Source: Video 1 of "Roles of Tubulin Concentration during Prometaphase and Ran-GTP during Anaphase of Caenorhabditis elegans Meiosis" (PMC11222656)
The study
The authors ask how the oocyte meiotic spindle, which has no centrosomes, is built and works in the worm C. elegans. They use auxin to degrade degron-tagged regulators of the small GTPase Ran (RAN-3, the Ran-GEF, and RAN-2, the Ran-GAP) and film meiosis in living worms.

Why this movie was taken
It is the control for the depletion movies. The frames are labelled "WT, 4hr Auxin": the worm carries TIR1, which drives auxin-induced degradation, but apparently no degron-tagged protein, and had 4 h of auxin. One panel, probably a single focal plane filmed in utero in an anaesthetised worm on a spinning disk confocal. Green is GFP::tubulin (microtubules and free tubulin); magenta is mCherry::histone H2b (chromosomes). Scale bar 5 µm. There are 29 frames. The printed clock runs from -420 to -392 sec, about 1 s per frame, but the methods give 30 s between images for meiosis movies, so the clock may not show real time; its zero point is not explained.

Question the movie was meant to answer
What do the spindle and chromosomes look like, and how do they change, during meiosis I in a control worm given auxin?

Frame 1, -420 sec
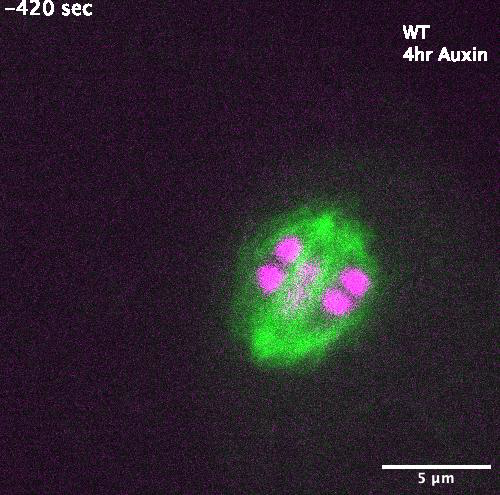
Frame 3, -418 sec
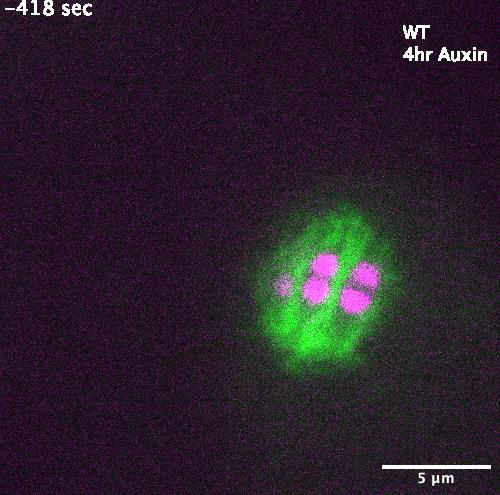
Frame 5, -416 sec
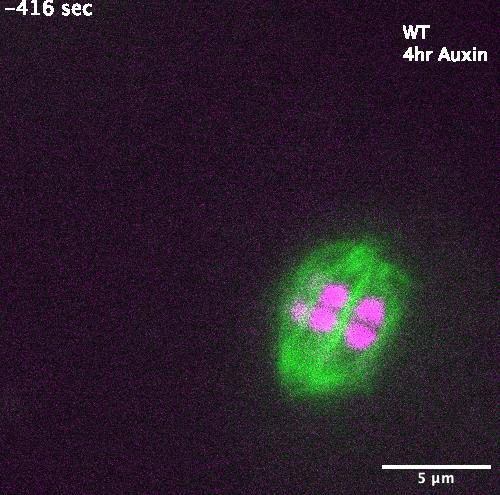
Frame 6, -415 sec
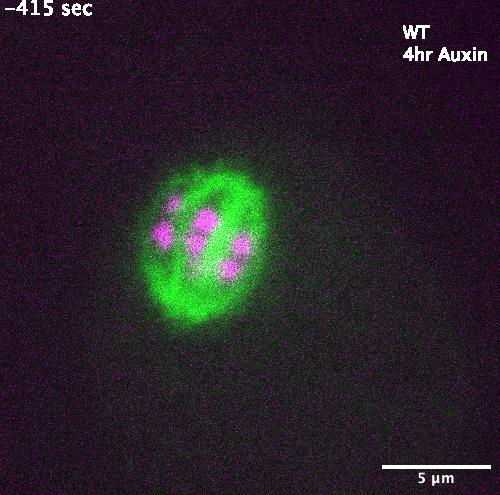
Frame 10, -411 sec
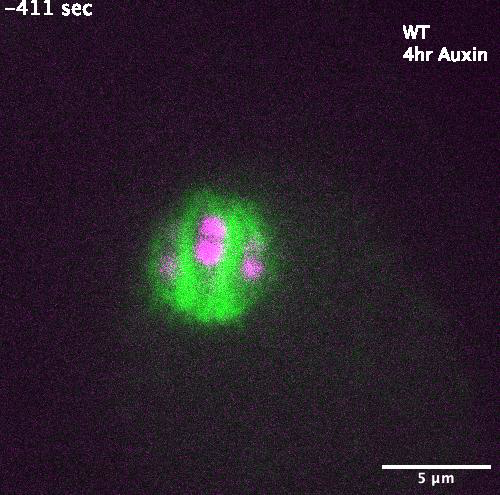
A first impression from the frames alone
The clock start and frame count fit a -420 to +420 s movie at 30 s per frame, with zero at frame 15. Seen: the clock starts at -420 and advances 1 per frame for 29 frames. Arithmetic: with the 30 s interval given in the methods, frame 15 falls at exactly 0 s and frame 29 at +420 s. Frame 15 is also the first frame showing a short, wide spindle aimed at the oocyte edge with the central homologs clearly further apart. Inference: the start value is right, the stamp's step was wrong, and zero marks an event such as anaphase onset or completed shortening and rotation. The notes left the zero unexplained. This would give real rates, for example about 0.5 µm/min for separation in frames 19-25, and a common reference for the depletion movies.

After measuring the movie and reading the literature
A mis-stepped movie clock, probably 30-second frames
The clock printed on this one control movie of worm egg division cannot be real time; frames about 30 seconds apart fit the chromosome speed best, but nothing shows what time zero means, and the paper's own figure puts zero at an earlier stage.

First, what could not be tested: there are no raw timestamps, and none of the 5 other movies opened has a clock with a meaningful zero. The claim about zero therefore rests on one spindle in one movie.

The biology serves as the ruler. In meiosis I the worm spindle shortens, homologous chromosomes part, and a growing midzone pushes the two masses apart. The source paper plots the speed of that last step: about 0.012 µm/s in matched controls, range 0.003-0.020 (Fig 2G).

All 29 of 29 printed stamps advance by one second from -420. I measured separation at 0.35-0.48 µm per frame, depending on the window, by median over ten segmentation settings, one of which failed at one frame. Read as seconds, that is 30-40 times the published mean. The clock is not real time. At 30 s per frame the speed is 0.0115-0.016 µm/s, within the control range; at 20 s it is 0.017-0.024, at the top; at 15 s 0.023-0.032, above every matched control point but not above 1 of 4 points in another control; 10 s is excluded against the controls. The methods say 30 s. I hold 30 s at about 70%, with a true rate of about 0.7-0.95 µm/min rather than the first reader's 0.5.

Zero at frame 15 is weaker. At 15 s, -420 falls exactly on the last frame, so the neat arithmetic is not unique. Frame 15 does show a short, wide spindle with the central pair 2.45 µm apart, against 0.96-1.29 µm in frames 9-13, but the other 2 of 3 visible pairs are only 1.3-1.5 µm apart. Frames 12-14 are out of focus, so separation began somewhere in 12-15. Shortening runs on past frame 15, and in-plane rotation ended by about frame 9. Only anaphase onset remains as a sensible event.

Several results go against a common reference. Fig 2A's 0 s is a metaphase spindle with paired homologs, and its stage timing fits about 14 s per frame of Video 1 better than 30 s, though apparently in another embryo. In Fig 2B, 5 of 5 non-zero labels are not multiples of 30. Video 2 fits about 10 s per frame. Video 4's stamp also advances 1 per frame and seems twofold slow; careless stamping is an inference.

The nearest paper is the source itself, which already reports the interval and the real rates. What remains is a labelling artefact in one movie. Zero as anaphase I onset at frame 15 is possible (about 40%), unproven.

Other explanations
(1) 15 s interval, zero on the last frame (29). For: equally exact arithmetic; Fig 2A passes from a spindle about 6.4 um long (0 s) to separation about 3.1 um (210 s, read by eye from the figure), which in Video 1 spans about frames 8 to 23, i.e. 14 s/frame. Against: speed 0.023-0.032 is above every matched control point; frames 8-11 may be foreshortened; apparently another embryo; methods say 30 s. About 15%.
(2) 20 s interval, zero at frame 22. For: speed 0.017-0.024 overlaps the top of the control range; Fig 2B labels are all multiples of 20. Against: methods; no event at frame 22. About 12%.
(3) -420 is not an offset from an event in this clip (arbitrary, or from a longer recording). For: Fig 2A has an unlabelled panel before its 0 s, and its zero is a metaphase spindle. Cannot be excluded; about 30%, overlapping with any interval.
(4) The 1 s clock is true: excluded by speed.
(5) Frames missing between 14 and 15: possible, not needed because refocusing explains the jump; untested.

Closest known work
Nearest: PMC11222656 (source, opened): states 30 s and plots control anaphase I velocity in real units; does not define the video's zero. What is left as new is only the observation that Video 1's stamp contradicts that speed. PMC11042349 (preprint, passages opened): same 30 s statement; no zero found. PMC11364988 (same laboratory, passages opened): same kind of imaging, every 5 s, so intervals vary. PMC8225387 (passages opened): spindle shortening and midzone growth at the same stage; no bearing on this clock.

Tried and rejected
Against my reading or inconclusive: (a) V2 as a second 30 s clock: no clock, and anaphase I onset (about frame 7) to anaphase II (about frame 81) takes about 74 frames, 37 min at 30 s but about 12 min at 10 s, so probably about 10 s; its speed cannot be fixed because no scale is printed. (b) V4: stamp 0-61 min; anaphase I onset (about frame 28) to anaphase II (about 54-55) is 26-27 frames, i.e. 26-27 min by the stamp or about 13 min at 30 s, nearer the 690 s between 210 s and 900 s in Fig 2A; the stamp was probably left at step 1, but a slow embryo at 1 min per frame is possible. (c) Fig 2A stage timing favours about 14 s per frame over 30 s, weakly. (d) My first statement that 15 s is above all control points was too strong: 1 of 4 ran-2::AID no-auxin points is at 0.024. (e) Video 1 was not convincingly matched to the Fig 2A embryo by eye. (f) k-means separation before frame 18 splits sideways and was not used for speed.

